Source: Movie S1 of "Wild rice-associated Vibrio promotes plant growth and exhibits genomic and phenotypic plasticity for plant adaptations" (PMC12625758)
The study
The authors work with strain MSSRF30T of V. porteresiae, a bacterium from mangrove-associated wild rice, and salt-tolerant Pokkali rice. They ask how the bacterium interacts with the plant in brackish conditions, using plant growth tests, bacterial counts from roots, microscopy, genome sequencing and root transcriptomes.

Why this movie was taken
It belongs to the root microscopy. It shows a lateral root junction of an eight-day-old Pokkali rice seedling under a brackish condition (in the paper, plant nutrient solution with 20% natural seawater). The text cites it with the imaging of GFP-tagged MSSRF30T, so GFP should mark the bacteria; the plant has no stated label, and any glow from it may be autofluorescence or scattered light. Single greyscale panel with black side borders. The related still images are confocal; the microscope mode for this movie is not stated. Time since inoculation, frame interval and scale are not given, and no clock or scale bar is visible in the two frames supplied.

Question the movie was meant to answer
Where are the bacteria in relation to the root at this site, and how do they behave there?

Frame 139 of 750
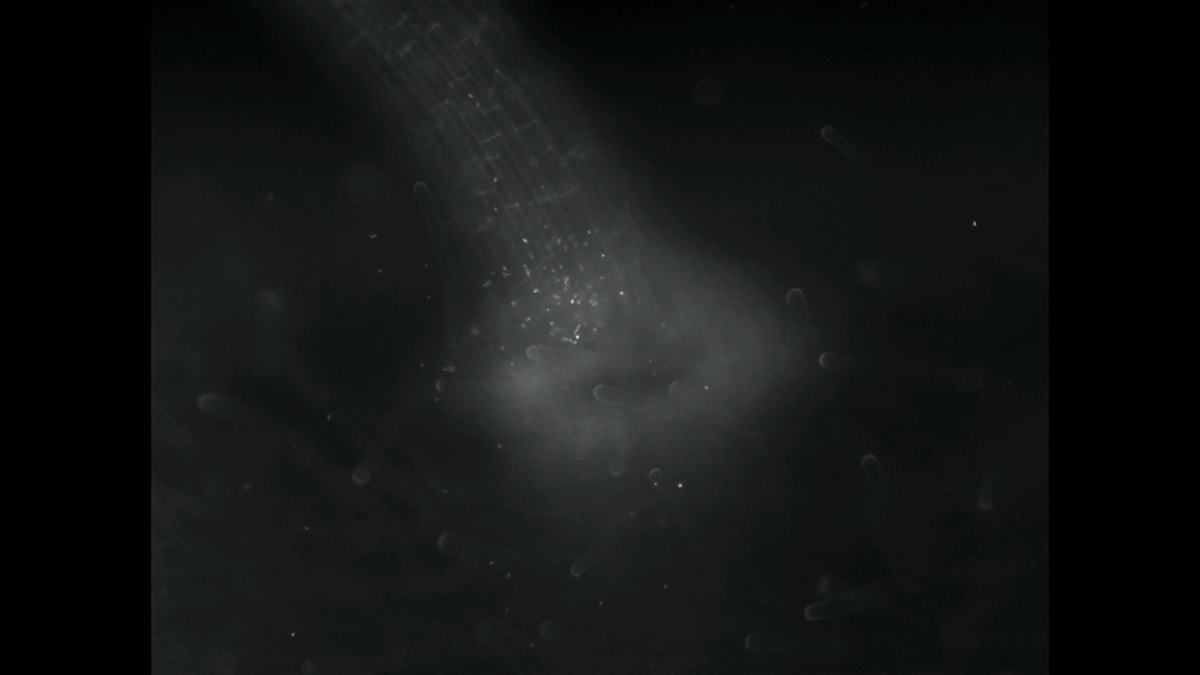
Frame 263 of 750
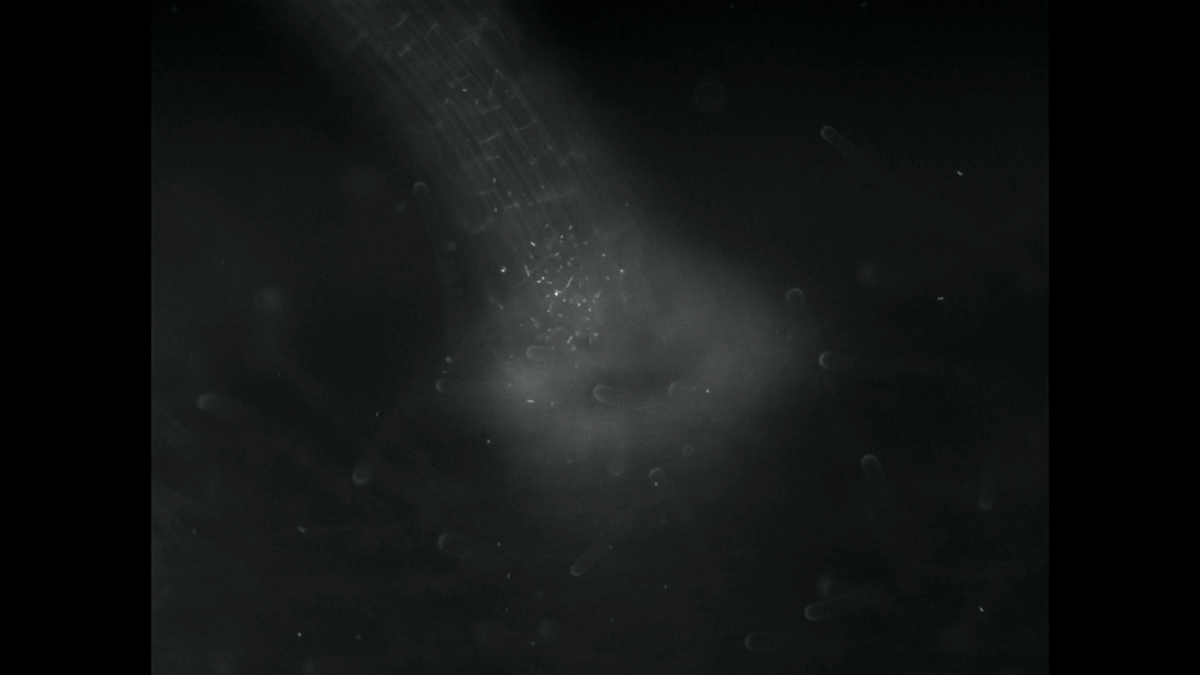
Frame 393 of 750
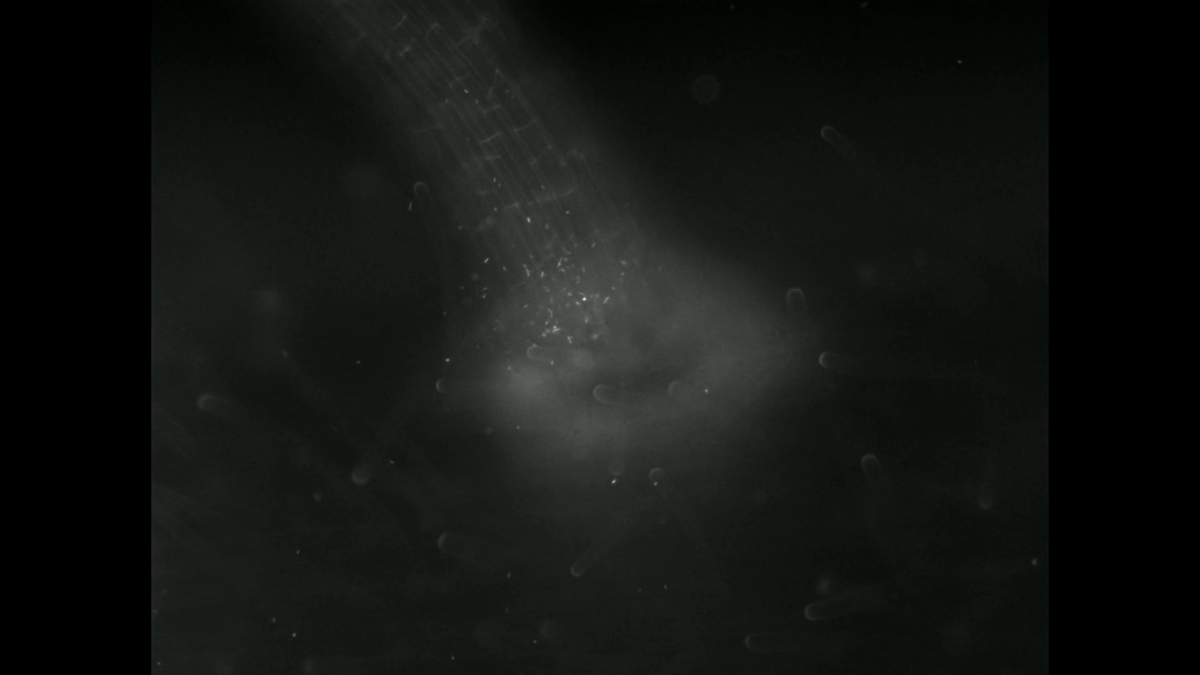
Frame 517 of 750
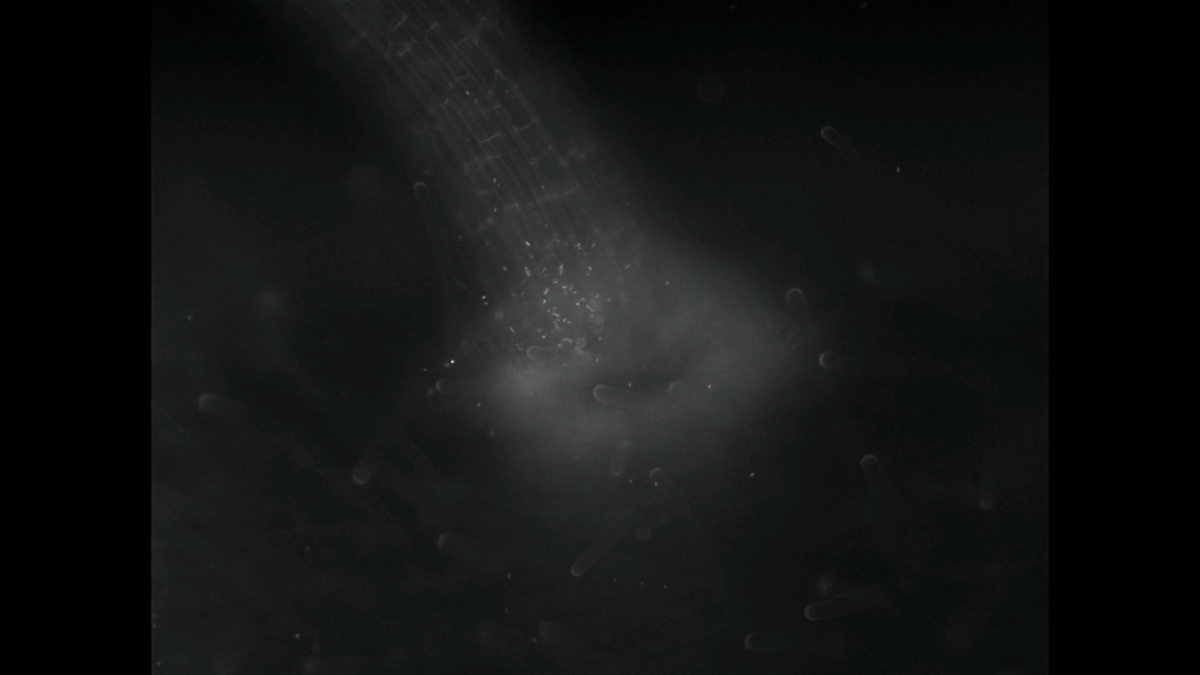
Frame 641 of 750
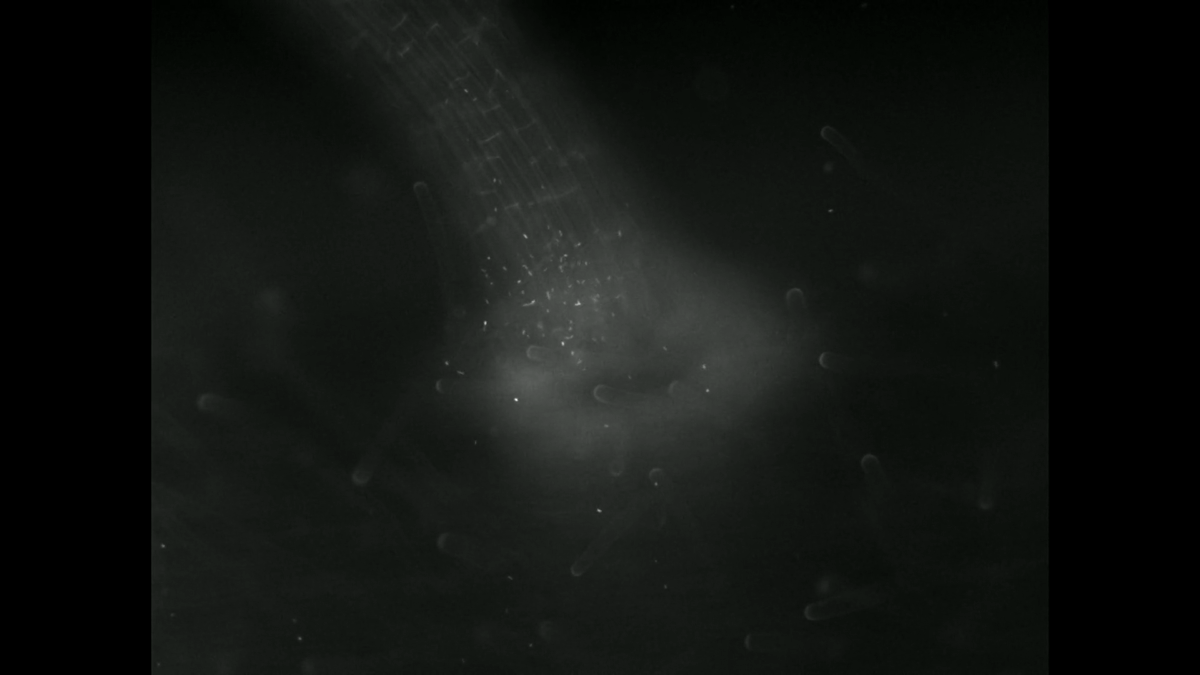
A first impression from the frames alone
A bacterium may switch from mobile to durably held during the movie. The frames show no clear steady signal at this point early on, an intermittent one from about frame 45, and a nearly unbroken line from about frame 75 to the end. The notes report cells held throughout and cells swimming, but not a lasting attachment event. Cells visiting and then attaching would explain how a turning-over population could seed anchored members. Reversible then irreversible attachment is known in other bacteria; that this is one cell settling is inference. A small focus change or persistent compression residue could give a similar line.

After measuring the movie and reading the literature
One bacterium stops on root and stays
At the base of a rice side root, a bacterium-sized fluorescent spot appears suddenly at an empty point and is still there when the movie ends, the only one of 5-7 such long stops to last, although it keeps rocking and so is not shown to be permanently fixed.

A bacterium very probably stopped and stayed, but a switch to permanent attachment is not shown. Two tests failed: no swimmer can be uniquely traced into the point, and movement does not settle for good, because it tightens until about frame 600 and then loosens. A third, whether it would ever leave, cannot be run.

What is seen is one event. The kymograph line lies at about pixel (578,303), at the lateral root's base. The point is empty over frames 17 to 43 and holds a cell-bright spot from frame 45. Neighbouring immobile spots and a root-hair tip do not sharpen at that time, so focus did not uncover it. It is detected in every sampled frame to the end, while nearby random points have a median occupancy of about 12%. The 'intermittent' phase in the first reader's note is the spot moving off the sampled line.

Among holds that began during the movie on empty background and lasted at least 100 frames, 1 of 7, or 1 of 5 under a stricter setting, reached the end. It lasted about 700 frames, against 194 to 322 for the next longest under three settings. The others ended, so long stops here are generally reversible, and this one may be the tail of the same process.

It is round and bright at first and more elongated later, which may mean an end-on cell tipping over; that is inference. It keeps rocking and turning, more than three immobile spots, but no more than another rocking spot, (548,310). Passing cells meet it and move off. Because odd frames were unavailable and overlaps occur, one cell replacing another is still possible. Adhesion, tethering, pili and passive trapping are all untested.

In the passages and figures opened, the source paper uses the movie for colonization of the junction, lists motility and pilus genes, draws pili as attachment aids, and infers firm attachment from counts; it describes no landing. The nearest known result is V. cholerae landing through running, lingering and attaching on an artificial surface; motile Bacillus settling on Arabidopsis roots has been filmed. What is left as new is a single example of a Vibrio stopping and holding on a rice root. More movies, the frame interval and scale, and a non-motile or pilus-lacking comparison would be needed to say more.

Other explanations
1) Focus change revealing a cell already there: static neighbours and hair tip do not sharpen, no earlier trace; 3%.
2) Compression residue: it moves and rotates at cell contrast in every sampled frame; 1%.
3) Wall feature: absent before frame 45; under 1%.
4) Different cells in succession at one sticky site: open. Odd frames unseen; overlaps at 73-77 and in later contacts; holds recur at (535,244) and (578,244). No gap seen here; about 12%.
5) Passive trapping in a groove or mucilage instead of adhesion: not separable; it changes the cause, not the event.
6) The long tail of one reversible stopping process: 4-6 other long holds ended, and late loosening fits it. With n=1 it cannot be excluded; given that the landing is real, more likely than a distinct durable state.

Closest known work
Nearest: PMC8282333 (opened by passages): V. cholerae lands by running, lingering (paused or tethered) and attaching, with MSHA pili as brake and anchor. Same: a Vibrio stopping with constrained motion. Differs: labelled appendages and artificial medium; there the attached cell becomes motionless, here it keeps rocking. Left as new: one such stop on a rice root in V. porteresiae.
PMC7042694 (opened by passages): P. aeruginosa; most landings end in detachment. Same: most stops end. Differs: species, flow cell, long timescale.
PMC6855561 (opened by passages): tethered P. aeruginosa stop rotating and lie along their long axis. Differs: antibody-coated glass.
PMC5137498 (opened by passages): real-time imaging of swimming Bacillus subtilis settling on Arabidopsis roots; no per-cell dwell analysis in the passages read.
PMC7174594 (opened by passages): round-looking cells were vertical rods seen from above, in aspen root biofilms.
PMC12727192 (abstract only): polar attachment of Bradyrhizobium to roots.

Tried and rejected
My first version said wobble declined and that the cell then was held: narrowed, because clean frames show late loosening. 'More mobile than immobile spots' holds against (504,268), (531,256) and the hair dot (scatter 0.09-0.35), but (548,310), present from the start, rocks as much (0.34-0.75), so rocking is not special to the newcomer.
Focus change: rejected. A rise in wall sharpness near frames 365-395 is far from onset. Splices: no near-zero frame differences. Bleaching: reference spots fade about 24-25% and cannot create an onset. Movie-wide census: many hits are wall features and the image border, so the cluster-only one was used. Arriving swimmer: plausible, not unique. Track excursions near 231, 540, 605 and 735: frames show passing cells. A statistical outlier claim: not safe with one case. No physical units: scale and interval unknown.

